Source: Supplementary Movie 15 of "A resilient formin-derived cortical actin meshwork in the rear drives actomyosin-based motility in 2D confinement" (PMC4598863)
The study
The authors study how the cortical actin of moving cells is built and what it does in migration, mainly in Dictyostelium amoebae with the formin ForA. They also test whether a related formin, mDia1, can be compared with it in mammalian cells.

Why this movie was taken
It belongs to the mammalian part. A B16-F1 mouse melanoma cell was transfected with EGFP-mDia1ΔDAD, a constitutively active mDia1 without its autoinhibitory domain. Cells were on laminin-coated glass-bottom dishes at 37 °C, filmed with a 40x objective. Left panel: epifluorescence of EGFP-mDia1ΔDAD (green; brighter means more of the fusion protein). Right panel: phase contrast of the same field. Actin and myosin are not labelled. There are 121 frames; the clock is min:s, but it reads 00:00 in both the first and last frames, so the frame interval and total duration are unknown. The caption gives the scale bar as 10 µm; the related still figure uses 20 µm bars, so treat absolute sizes with caution.

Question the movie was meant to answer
Where in the cell is active mDia1 found over time, and how does its distribution relate to the cell's shape and movement?

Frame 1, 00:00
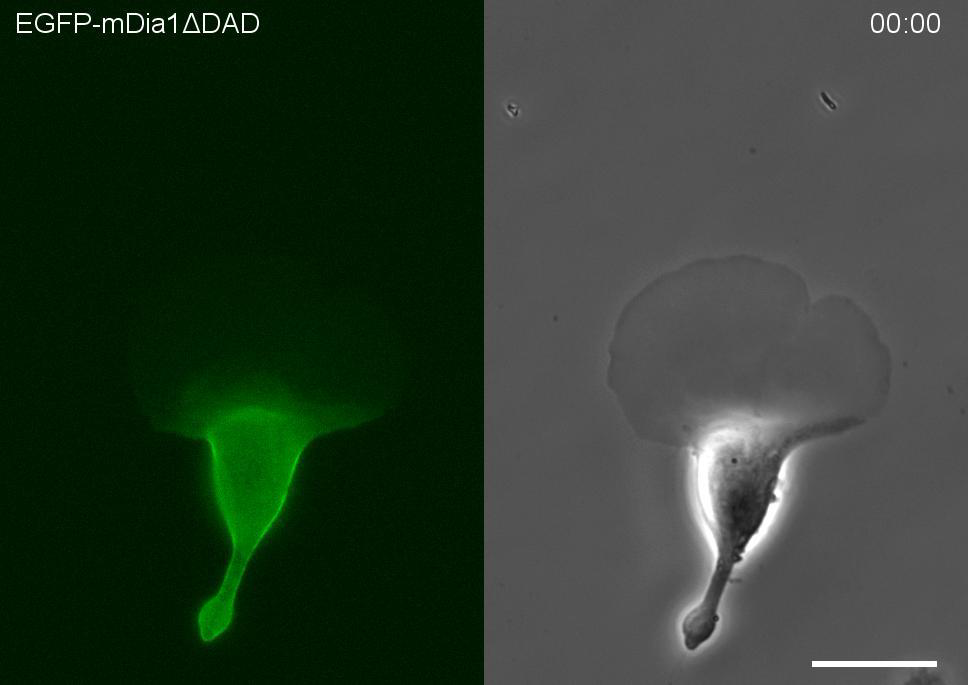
This melanoma cell is already strongly polarised, with a front built for protrusion and a rear shaped by its cortex. In B16-F1 cells on laminin, Arp2/3-branched actin normally pushes out a thin lamellipodium, while the actomyosin cortex holds the thick cell body in shape and helps retract the rear. mDia1 nucleates and elongates unbranched filaments. Normally its DAD folds back onto the N-terminal DID to silence it until Rho binds. Without DAD, this EGFP fusion stays active, so its position shows where active formin settles and could add cortical filaments.

Here the cell spreads a broad, flat fan, notched into two lobes, ahead of a tall, phase-bright-edged body that narrows into a stalk with a swollen end, probably a tail still attached or slow to retract. EGFP-mDia1ΔDAD is concentrated in the body and tail and scarcely detectable in the fan, with no band at its leading margin. Epifluorescence favours thick regions, so the body's overall brightness is weak evidence, but the sharp lines along its flanks indicate enrichment at the cortex. Formin is therefore biased to the rear cortex. Whether that bias persists as the cell moves, which the shape predicts would be fan-first, is what later frames can test.

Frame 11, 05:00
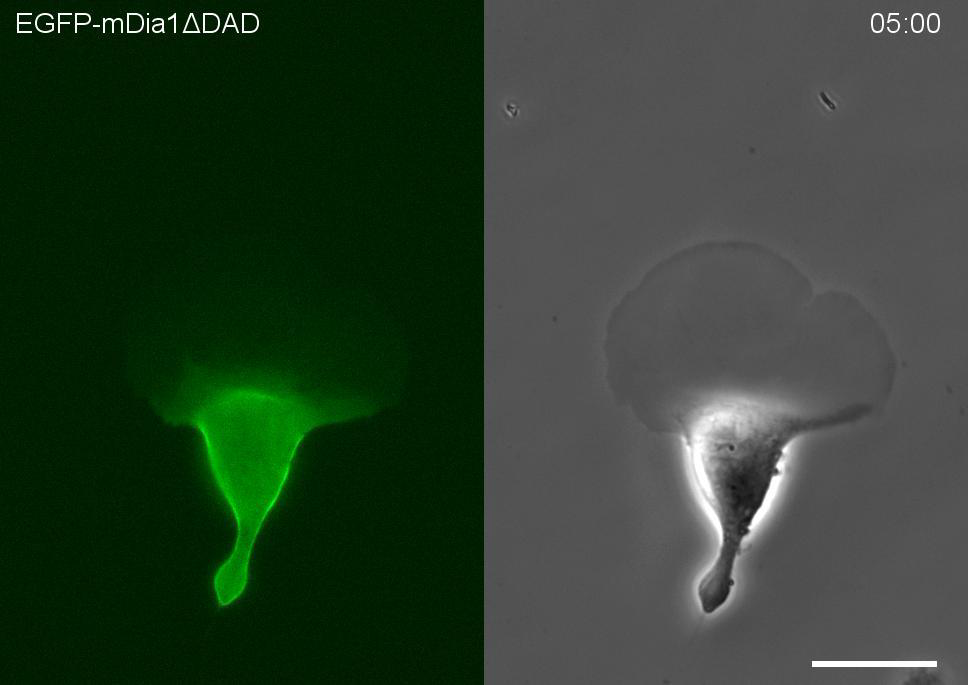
The cell is moving fan-first, as its shape predicted, and over these five minutes its rear catches up with its front. The lamellipodial edge creeps forward and keeps its two lobes, while the tail tip travels about two and a half times as far, steadily rather than in a snap. The stalk shortens and the whole cell becomes more compact. My earlier reading of the tail as slow to retract no longer fits. A faint thread trailing from its tip is probably a retraction fibre, so adhesions there are likely yielding gradually under cortical tension, though neither adhesions nor myosin are labelled.

EGFP-mDia1ΔDAD stays with the body and tail as they advance, lining the flanks and outlining the swollen tail end, and still forms no band at the leading margin. The rear bias therefore persists through movement. Active formin may supply filaments on which myosin pulls, but its presence in a retracting cortex does not show that it drives retraction.

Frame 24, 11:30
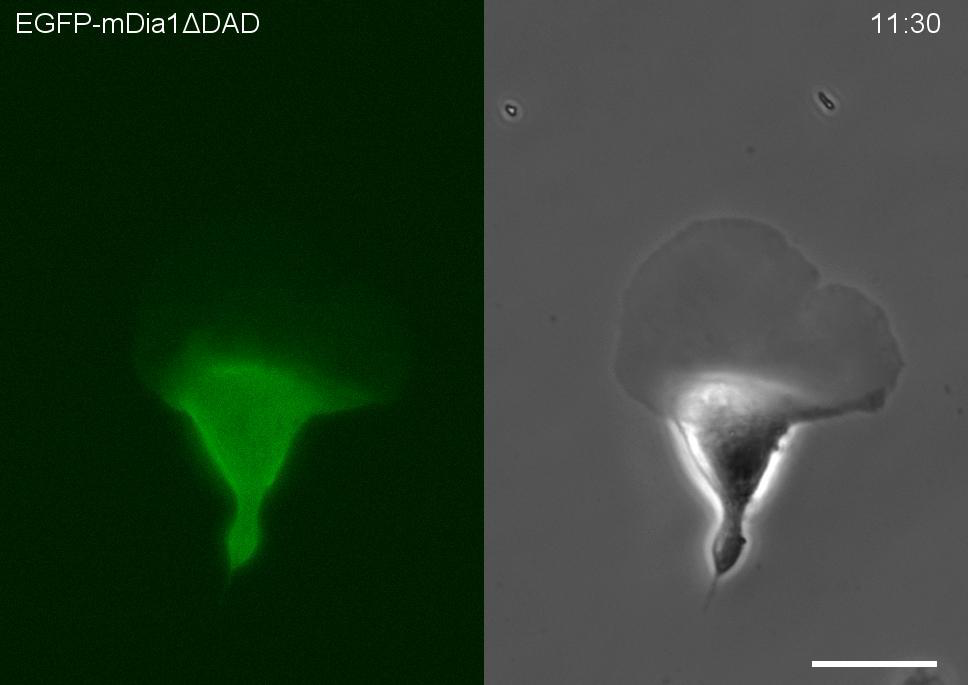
The cell keeps advancing fan-first, now more nearly as a unit: the leading edge and front of the body move forward by similar amounts, while the tail tip travels about half as far again, so the rear is still catching up but less steeply than before. The thread behind the tail now spans ground the tip occupied at 05:00 and carries faint EGFP signal. That supports a retraction fibre, a membrane tether left as the tail pulls free of laminin.

The EGFP-mDia1ΔDAD lines along the flanks and tail are sharp until 08:00, blur abruptly at 08:30 and are nearly lost by 10:30. So sudden a loss along the whole outline at once, with the body still almost as bright, points to a focus shift rather than formin leaving the cortex. Its overall bias survives: signal fills the body and tail and extends along the thick side arm bordering the fan's rear, while the leading margin still lacks a band. Steady retraction probably reflects continued cortical contraction, which remains unlabelled.

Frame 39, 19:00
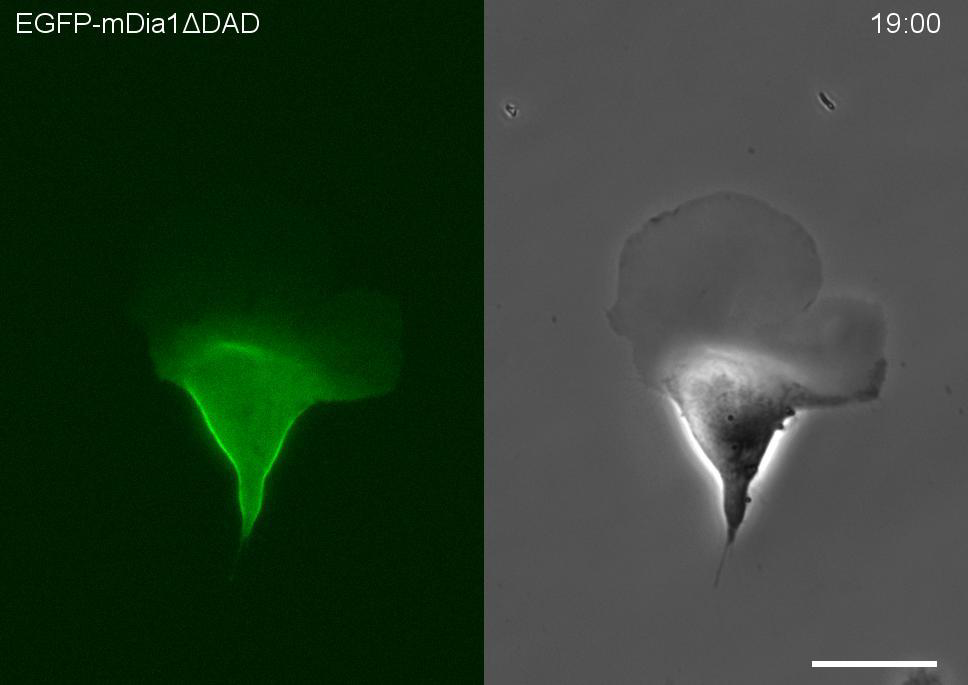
The two lobes of the cell's front now diverge: the larger keeps protruding, while the side lobe shrinks back, withdrawing its outer margin and deepening the notch. Lamellipodial assembly probably still outpaces retraction in one lobe and no longer does in the other, concentrating advance along the main axis. The tail tip moves forward only about a quarter more than the leading edge, so the cell travels nearly as a unit. Its swollen end narrows into a smooth taper, probably as cytoplasm is drawn or squeezed into the body. The thread's far end also shifts forward, so its attachment is slipping, breaking or being drawn in.

Sharp EGFP-mDia1ΔDAD lines return along the flanks and tail all at once at 12:30, which confirms that their earlier loss was mainly focus. The curved line where the body meets the fan, already present before the blur, sharpens again with them; it is perhaps cortex at that step in thickness. The shrinking lobe shows more diffuse signal, which thickening could explain without recruitment; the advancing margin still lacks a formin band.

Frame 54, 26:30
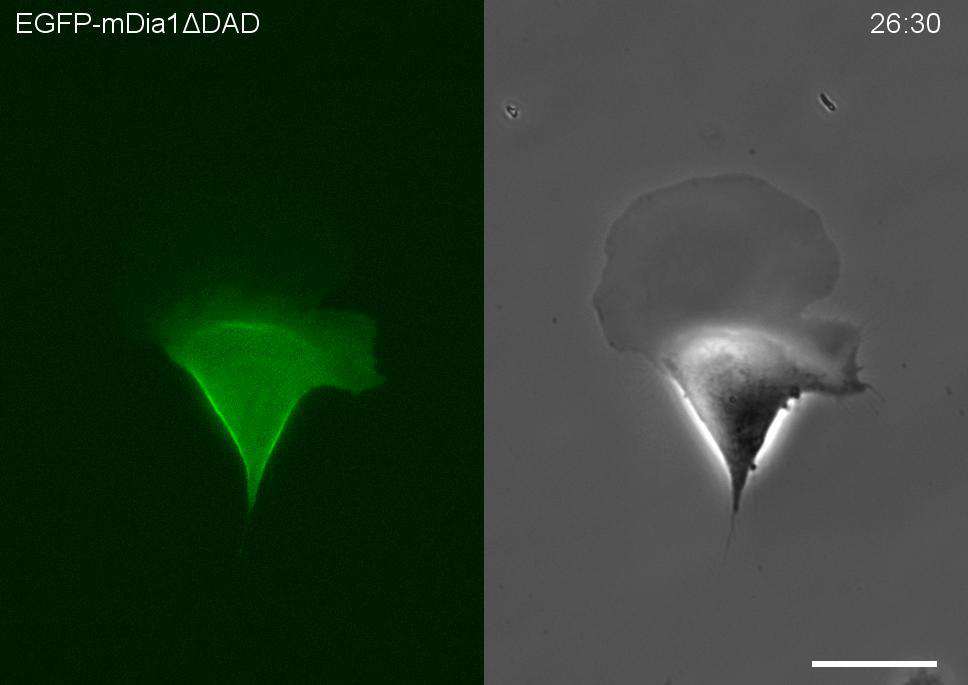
The cell now puts its protrusion into one lobe while the side lobe collapses. The main lamellipodium advances and also spreads sideways into a broader fan, probably through branched actin assembly along most of its margin. The side lobe keeps shrinking toward the body and becomes phase-darker. By about 21:30 its outer edge is concave between two spikes, and by 24:30 fine fibres trail from its corner. This looks like a margin pulled inward between points that still grip laminin, so local contraction or loss of assembly, or both, could be responsible.

The tail sharpens to a point and moves about three quarters as far again as the leading edge, so the rear is once more catching up.

EGFP-mDia1ΔDAD keeps lining the flanks, most clearly on the side away from the collapsing lobe. That lobe now outshines the main fan, but its signal stays diffuse, so thickening remains a sufficient explanation. The widening front still lacks a formin band, so active mDia1 need not concentrate there for it to advance.

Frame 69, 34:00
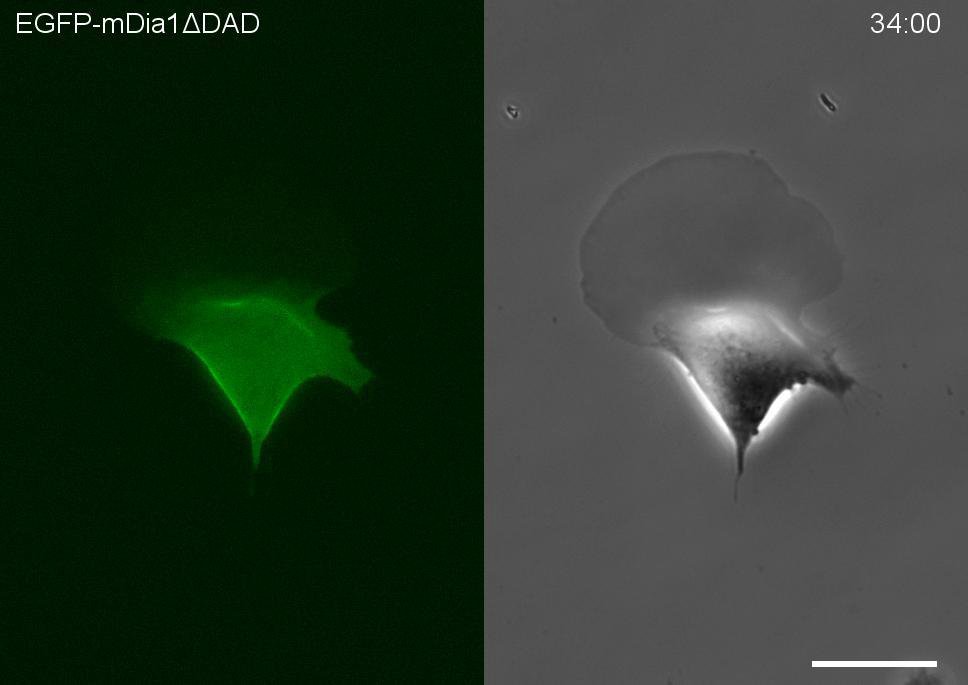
The collapse of the side lobe now narrows this cell toward a single front. The lobe's tip slips only slightly, while its margin facing the main fan draws back into a spike and leaves fine fibres over the ground it vacated. This supports inward pulling between resisting adhesions, although myosin and adhesions remain unlabelled. The main lamellipodium still advances and widens on the opposite side. A shallow dent appears in its margin by 30:00 and persists, so assembly or adhesion probably falters locally.

The tail tip moves nearly twice as far as the leading edge, and the body front keeps pace with that edge, so the rear is compacting the cell. The shrinking tail is drawn into a thin stalk, and the thread behind it shortens.

EGFP-mDia1ΔDAD still lines the flanks. The line at the body–fan step now extends obliquely toward the collapsing lobe, matching a phase-bright ridge. This fits cortex or a membrane fold there, without proving formin recruitment. The leading margin still lacks a formin band.

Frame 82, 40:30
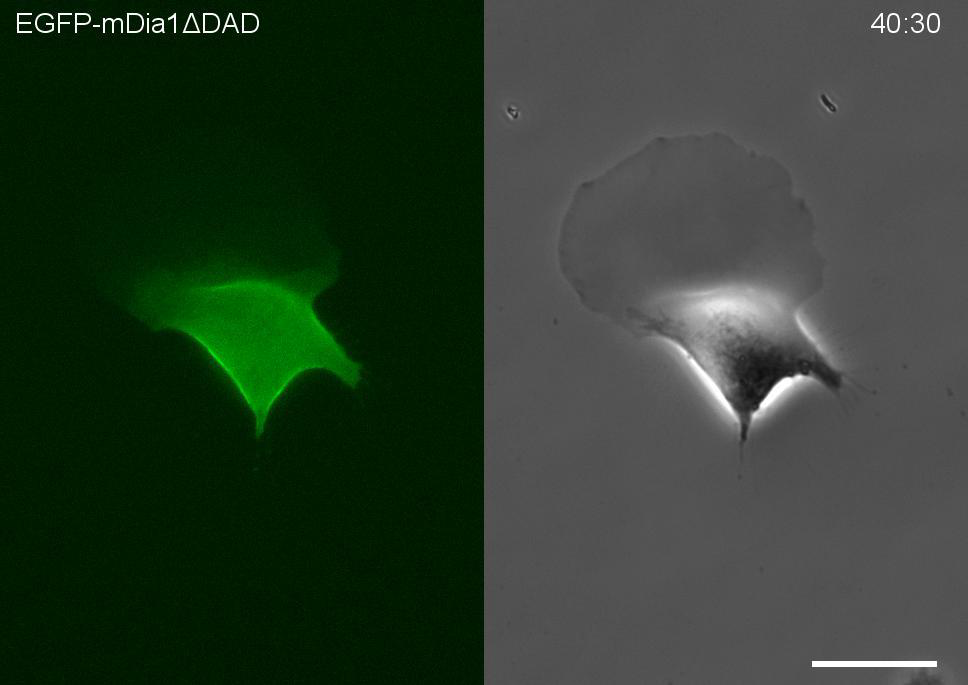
The former side lobe is now reduced to a narrow, thick arm, and the cell's single front shifts toward the opposite side. The thin remnant between arm and fan has drawn back, so by about 38:30 a smooth phase-bright flank lies where the oblique ridge was. That ridge was therefore probably the thick body's edge. The arm's tip slips only a little and leaves fibres, so it probably still grips laminin.

The lamellipodium advances forward and away from the arm, but its margin on the arm side withdraws and becomes serrated, probably where assembly or adhesion is failing. Higher on the same margin the lamellipodium has met a small particle lying on the dish; from about 36:00 the edge hangs back at it in a shallow notch while the front beyond pushes on, so the particle probably blocks or weakens protrusion locally. The tail tip again outpaces the leading edge, by more than half, and its stalk shortens. By 40:00 its thread has drawn away from a speck that stays on the dish with faint EGFP signal, probably a fragment of the fibre left on laminin.

EGFP-mDia1ΔDAD lines the body–fan step and the concave rear edges between tail and side corners, arcs that suggest cortex under tension between anchored points. The body looks brighter, which compaction could explain, and the leading margin still lacks a formin band.

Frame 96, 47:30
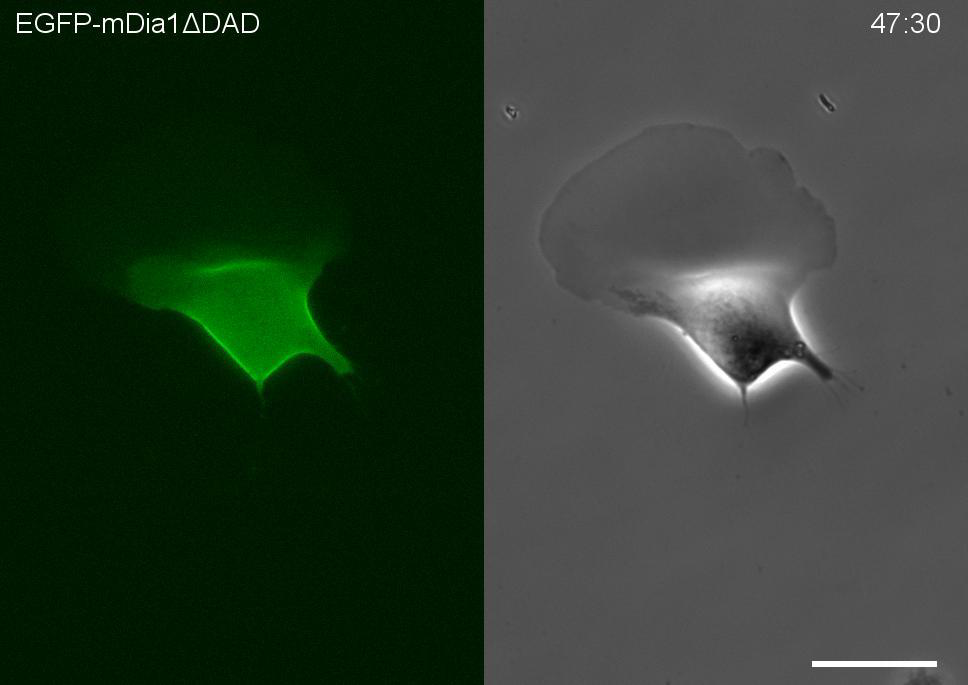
The cell becomes shorter and broader as its rear closes on a front that now grows mainly sideways. The lamellipodium creeps forward only a little but spreads on both flanks, while the body front advances about twice as far and the tail tip several times as far. From about 41:30 the arm-side margin, which had been withdrawing, re-extends in small scalloped lobes that partly smooth out by 46:30. Assembly or adhesion there had therefore failed only temporarily, and the cell had not made a lasting turn away from the arm. The two notches that separate these lobes stay almost where they were. One still sits on the particle, with the margin growing out on both sides of it; the other has no visible obstacle.

The tail stalk is almost entirely absorbed, leaving a pointed corner with a fine retraction fibre. The arm thins and its tip slips slightly, still trailing fibres, so it probably remains the more stubborn rear anchor.

EGFP-mDia1ΔDAD keeps lining the rear edges, including the flank from fan to arm, and its line at the body–fan step moves forward with the body. The renewed protrusion forms without a visible formin band, strengthening the case that lamellipodial growth does not require active mDia1 to accumulate there.

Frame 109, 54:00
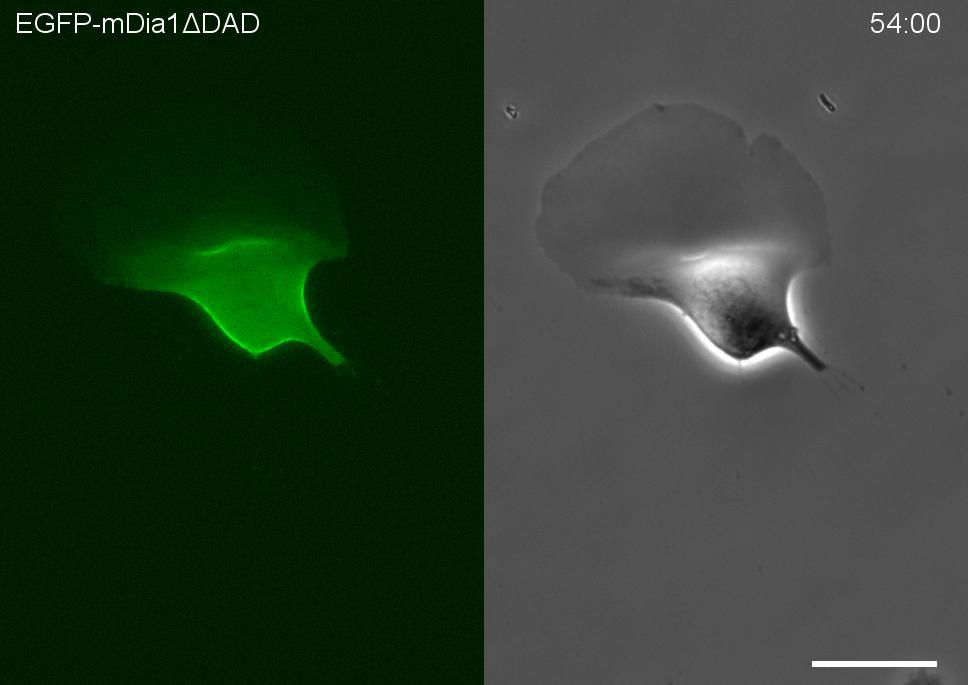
The cell goes back to advancing more nearly as a unit: its front and body move forward by similar amounts and the tail corner only about a third further, while the sideways spreading of the last interval stops. The scalloped lobes near the arm side merge into a smoother margin by about 51:00, leaving one narrow cleft. The cleft is the notch at the particle on the dish, and it stays pinned there while the lamellipodium passes on both sides. The particle therefore probably obstructs the edge or denies it adhesion, rather than the actin network failing at a random spot.

At the rear, the tail corner blunts gradually into a rounded edge and its retraction fibre shortens to a faint stub, with small specks left on the dish along its former line. A corner that rounds as its tether dwindles has probably lost most of its grip. The arm's tip slips forward only about half as far as the front and still trails fibres, supporting it as the main remaining rear anchor.

EGFP-mDia1ΔDAD still lines the rear edge, including the rounded corner, so its enrichment does not depend on a sharply pulled-out tail. The body–fan line advances with the body, and the leading margin still shows no formin band.

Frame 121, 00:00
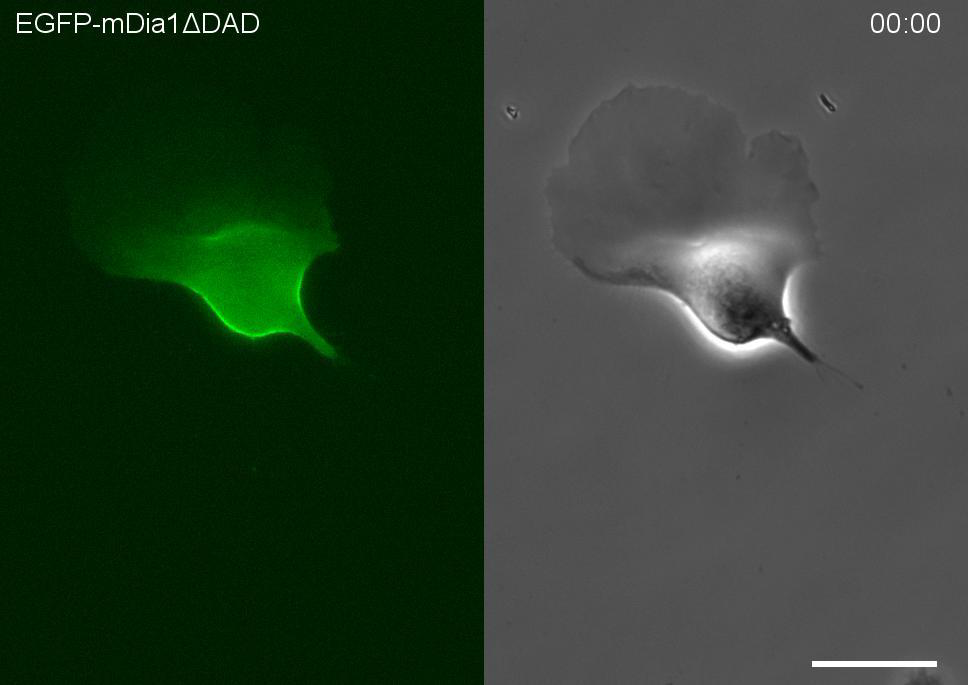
The cell keeps advancing fan-first over the last six minutes, but its lamellipodium loses width and coherence. The clock has rolled over at 60 min. The main lobe pushes forward while both side margins draw back, and the cleft deepens as that lobe passes the particle that still sits at its base. From about 58:00 to 59:00 the rest of the margin becomes notched and scalloped, after short dark folds appear briefly at different places along it. These folds are probably ruffles, lamellipodium lifting where adhesion is weak. Unlike the cleft, these new notches have no visible obstacle, so assembly and grip now probably vary along the edge.

The rear edge follows at nearly the front's pace and rounds smoothly as its fibre stub disappears, supporting release there. The arm's tip slips less and still trails fibres.

EGFP-mDia1ΔDAD still lines the smooth rear edge and the flank beside the arm. The body–fan line weakens until about 58:00 and then partly recovers, while the flank beside the arm stays sharp, so a shape change at that step is as likely as focus. The fan's signal stays faint and diffuse. Across the hour, active formin remains biased to the rear cortex, with no band at the leading margin. This association alone cannot show that it drives retraction.

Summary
This melanoma cell migrates by pairing a thin lamellipodium in front with a thick, cortex-bounded rear. The clock advances 30 s per frame and rolls over once, so the movie lasts 60 min. Over it the tail end travels roughly 1.7 times as far as the leading edge, so the cell shortens as it advances. Branched actin probably pushes the front, and actomyosin tension probably draws in the rear; neither is labelled.

At first the cell has a two-lobed fan and a long stalk with a swollen end. The stalk shortens, trailing a retraction fibre from about 05:00 that later leaves specks with faint EGFP signal on the dish. By 19:00 the side lobe is collapsing, and by 40:30 it is a narrow arm that still seems to grip laminin. The tail is a pointed corner by 47:30 and a smooth rounded edge by the end, while the arm remains the last anchor. The lamellipodium meets a particle on the dish at about 34:00 and stays notched there; it spreads sideways from 41:30 to 47:30, and its margin becomes scalloped after 58:00. EGFP-mDia1ΔDAD fills the body and lines its rear edges, apart from a defocused spell from 08:30 to 12:00.

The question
The movie answers the "where" clearly and the relation to movement only partly. Active mDia1 is biased to the body and rear cortex, opposite the direction of travel. Sharp lines mark the flanks at 00:00, 34:00 and 47:30, and the rounded rear at the final 00:00; such edge lines are stronger evidence than body brightness, which thickness inflates. In the fan the signal rises smoothly from the margin inward, with no visible leading-margin band even while advancing or re-extending, though epifluorescence could miss a weak one. The bias persists from stalked to rounded rear, so it follows the rear rather than one shape. It fits other work placing active mDia1 and mDia3 at the contractile rear cortex of polarised B16-F1 cells [PMC13632457], and resembles the rear accumulation of active ForA in this study's Dictyostelium cells. Whether formin drives retraction is untested here: there is no control cell, inhibition, or actin or myosin label. In other work, B16-F1 cells lacking mDia1 and mDia3 form multiple fronts and migrate poorly [PMC13632457], which supports a role in polarity.

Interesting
1. A line of EGFP-mDia1ΔDAD lies where the body meets the fan and moves forward with it (clear by 05:00–08:00, then at 19:00, 34:00, 47:30). It could be cortex separating body from lamellipodium, or just a steep membrane edge. Confidence that it is cortical: moderate to low. Test: confocal or TIRF imaging with a membrane marker, F-actin and myosin II.

2. A failed front becomes the last rear anchor: the side lobe is collapsing by 19:00, and its arm outlasts the original tail. Old lamellipodial adhesions may mature and resist release. The shape sequence is clear; the mechanism is a guess. Test: image paxillin or zyxin with traction force, then cut the arm by laser.

3. The lamellipodial cleft forms at a small particle that was on the dish before the cell arrived. The edge reaches it at about 34:00, is notched there from about 36:00, and by 51:00–60:00 has passed it on both sides, leaving a deep cleft. The particle may block the edge or mask laminin. Other notches form with no visible obstacle, so a particle is not the only cause. Confidence in the coincidence: high; that the particle causes the cleft: moderate, from one case. Test: scatter beads or pattern laminin gaps ahead of cells, with Arp2/3 and adhesions labelled, and see whether clefts form at them.

